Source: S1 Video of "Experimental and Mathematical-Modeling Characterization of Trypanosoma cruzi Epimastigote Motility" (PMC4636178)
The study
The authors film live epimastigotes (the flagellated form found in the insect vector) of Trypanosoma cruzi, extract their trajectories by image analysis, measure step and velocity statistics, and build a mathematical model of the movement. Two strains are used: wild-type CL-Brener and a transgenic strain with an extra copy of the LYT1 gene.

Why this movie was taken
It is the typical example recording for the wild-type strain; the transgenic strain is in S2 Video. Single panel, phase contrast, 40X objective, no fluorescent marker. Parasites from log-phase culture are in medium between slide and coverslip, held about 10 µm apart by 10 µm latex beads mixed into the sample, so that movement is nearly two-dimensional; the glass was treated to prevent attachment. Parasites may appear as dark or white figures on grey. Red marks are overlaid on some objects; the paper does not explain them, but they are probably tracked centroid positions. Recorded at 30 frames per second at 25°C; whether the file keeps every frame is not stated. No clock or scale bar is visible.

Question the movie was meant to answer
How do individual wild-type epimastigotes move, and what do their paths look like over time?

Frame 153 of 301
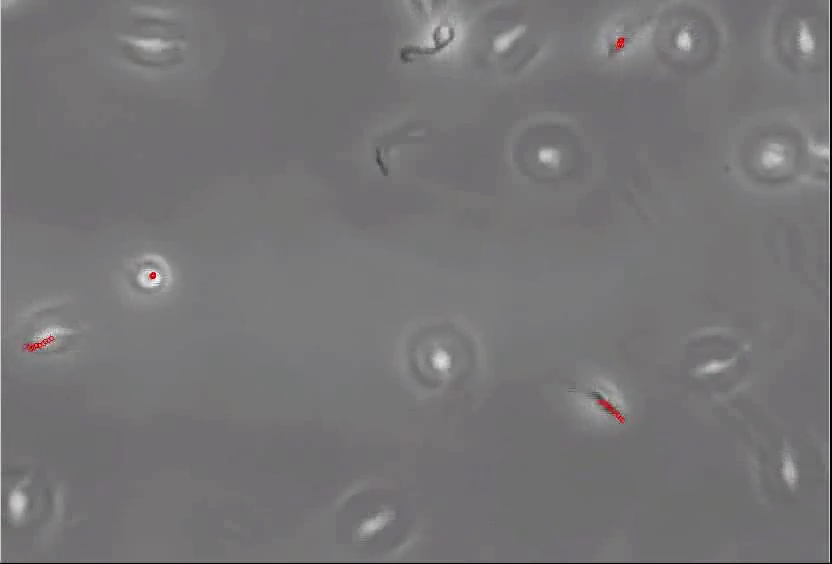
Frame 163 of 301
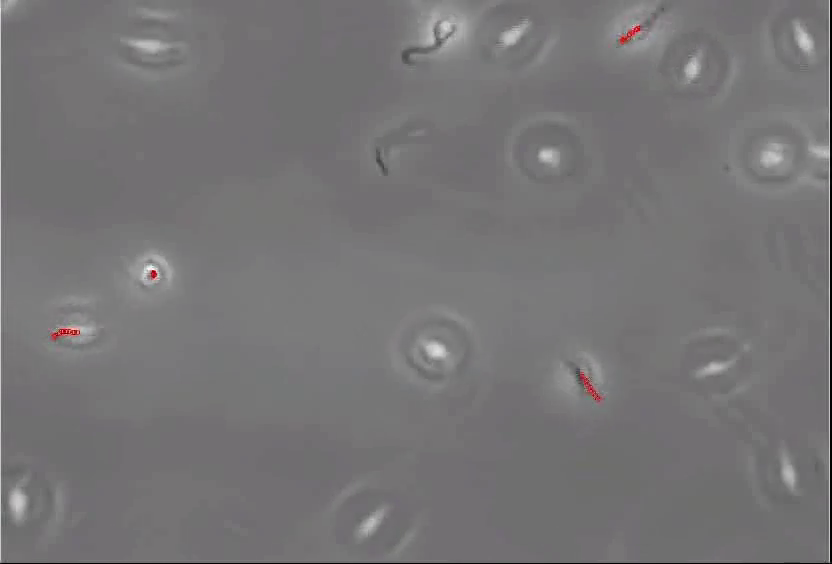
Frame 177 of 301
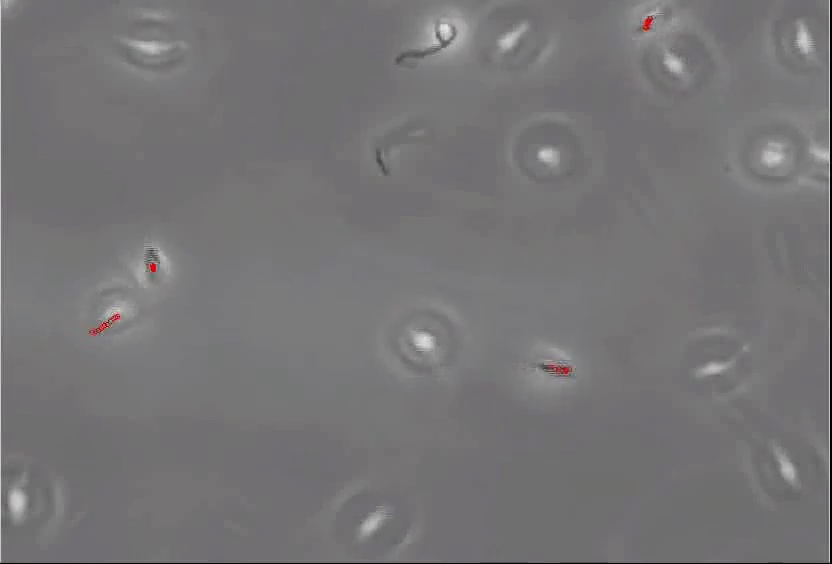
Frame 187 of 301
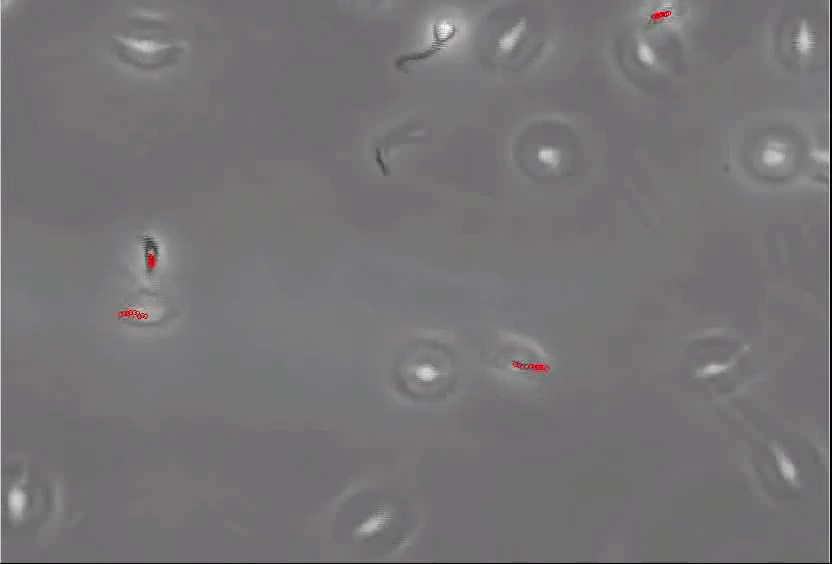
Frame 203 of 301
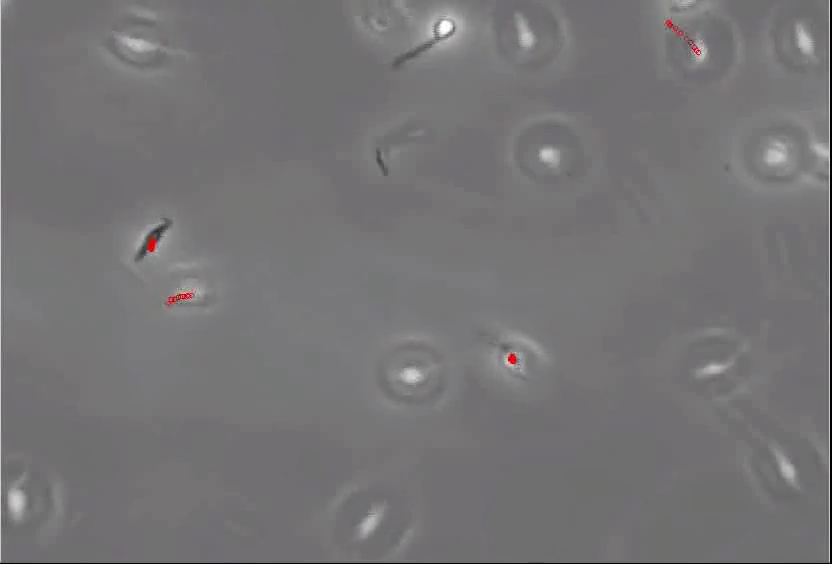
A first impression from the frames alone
The runner's small turns look periodic: the path undulates about once every 20-24 frames. Seen: the recent-position trail alternates between climbing and flat or descending with surprising regularity. It climbs near frames 153-155, 177, 198, 215-219, 239, 253-258, 279 and 301, and is flatter or descending near 163, 187-189, 206, 249, 266 and 291. The climbs recur roughly every 17-24 frames, or about 0.7 s if every frame is kept. The notes treated these as separate steering events. Inference: a regular undulation with a high net displacement is what a shallow helix looks like in projection, as if the cell rolls slowly about its axis with a fixed beat asymmetry. The turns would then be one continuous rotation and not independent steering choices. That would matter for a motility model built from step and turn statistics. A main rival is aliasing, because a flagellar beat near the 30 frames per second rate could appear as a slow oscillation.

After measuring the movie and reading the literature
Chagas parasite's path swings with a steady rhythm
One fast parasite does not steer at random: its path swings from side to side about every 20 frames (0.7 s at the stated frame rate) for eight cycles, and its out-of-focus halo changes at the same rhythm, which suggests, but does not prove, slow rolling along a shallow corkscrew.

Rolling was not observed directly, and the halo that might betray it follows the path rhythm in only 1 of 3 cells tested. What is firm is the rhythm of one cell.

That cell, a Trypanosoma cruzi epimastigote, enters at the left edge near frame 133 and crosses more than half of the field. Its heading swings by roughly 45 degrees once every 20.1 frames, for eight cycles. A tracker that masks the red overlay finds the same rhythm in the body, and none of 1000 AR(1) or 1000 random-walk simulations matched it. Its turns are strongly correlated: -0.90 at half a period, +0.88 at a full one.

The rhythm is not universal. Of four cells tested while swimming in this movie, two have a significant rhythm (the runner, and the top cell at about 25 frames with uneven gaps), one is suggestive at 14 frames (p 0.14), which is also the codec interval, and one has none.

The likeliest cause in the runner is an asymmetric body that rolls as the flagellum pulls it, so that a constant bend becomes a helix. Its halo oscillates at the same period (p 0.0005), a quarter cycle from the sideways motion, five times more than in-plane turning and overlay masking predict. Neither the top nor the lower-right cell shows this; their smaller swings may hide it, or they may merely steer from side to side.

The first reader's rival, a beat near 30 Hz seen as slow, is unlikely but open. The authors measure 10-15 Hz and the runner has a weak 10.6 Hz component, both at the same frame rate. The interlaced fields agree in phase, but my separation did not pass its control. High-speed filming is needed.

The source paper reports a faster zig-zag, calls runs quasi-rectilinear and simulates independent steps. None of its nine figures shows the slow rhythm, and its typical wild-type turning spectrum has no evident peak there, though that measure is insensitive to slow swings. One runner shows that independent turning fails for that track; whether it matters for the population is untested.

Helical swimming is well known in relatives: T. brucei at 2.8 Hz with about 8 beats per turn (the nearest result), epimastigote-like T. brucei mutants, Leishmania at 0.6 Hz. What seems unreported in open papers is the measurement in T. cruzi epimastigotes. S2 has no runner, so strain dependence is untested.

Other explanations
1. Planar left-right modulation of the beat, without roll: about 20%. It explains the path; the yaw-only model predicts about a fifth of the observed halo change in the runner. It is not excluded for the top and lower-right cells, where no halo rhythm was found. 
2. Aliasing of a beat near 28.5 Hz: about 10%. Against: authors' beat of 10-15 Hz (itself measured at 30 fps) and the runner's own 10.6 Hz component. The interlaced fields give equal amplitude and a phase difference of -4 degrees, where an alias predicts about 170; but the separation recovered only 0.35 of the expected 1.46 px half-frame displacement, and a second estimate recovered none, so the test did not pass its control and aliasing is not excluded. 
3. Random steering that looks periodic: under 2% for the runner. 
4. Overlay, codec or tracker artefact: under 2%. For the lower-right cell a codec effect is not excluded, since its 14 frames equals the refresh interval. 
5. Interaction with the second cell passed near frames 175-200: about 1%; the rhythm is the same before and after.

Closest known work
Nearest: PMC3499580 (opened). T. brucei bloodstream form: 2-3 Hz wave in the projected path, rotation 2.8 Hz, 18.3 Hz beat, about 8 beats per turn, brightness out of focus used as depth evidence. Same: projected wave, beats per cycle, focus modulation. Differs: species, stage, and rotation proven at 400-500 fps. 
PMC5308837 (opened): T. brucei procyclics and epimastigote-like ClpGM6 mutants rotate while swimming; L. mexicana promastigotes did not on that time scale (n = 6). Nearest in shape, not T. cruzi. 
PMC8238501 (opened): L. mexicana in 3D; procyclic cells follow meandering helices, 0.6 Hz rotation of the beat plane and 20 Hz beat. 
PMC8777028 (opened): T. cruzi epimastigotes at 5 fps; speed and tumbling, no helical path in the passages read. 
Not opened: PMC3116898, PMC4752354. Left as new: the slow path rhythm measured in T. cruzi epimastigotes, for which my searches found no open paper; paywalled papers were not searchable.

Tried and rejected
Trail-blob centroid: too smoothed; replaced by newest mark and body tracker. Body axis from image moments: flips, unusable. Splitting even and odd rows: invalid, the movie was rescaled vertically. Demodulating the interlace comb: failed or only partly passed its control. Brightness above minus below the cell: periodic but could follow tracker error, not used. Halo rhythm as a feature of all runners: rejected, 1 of 3. S2 as a negative control: rejected, no runner.

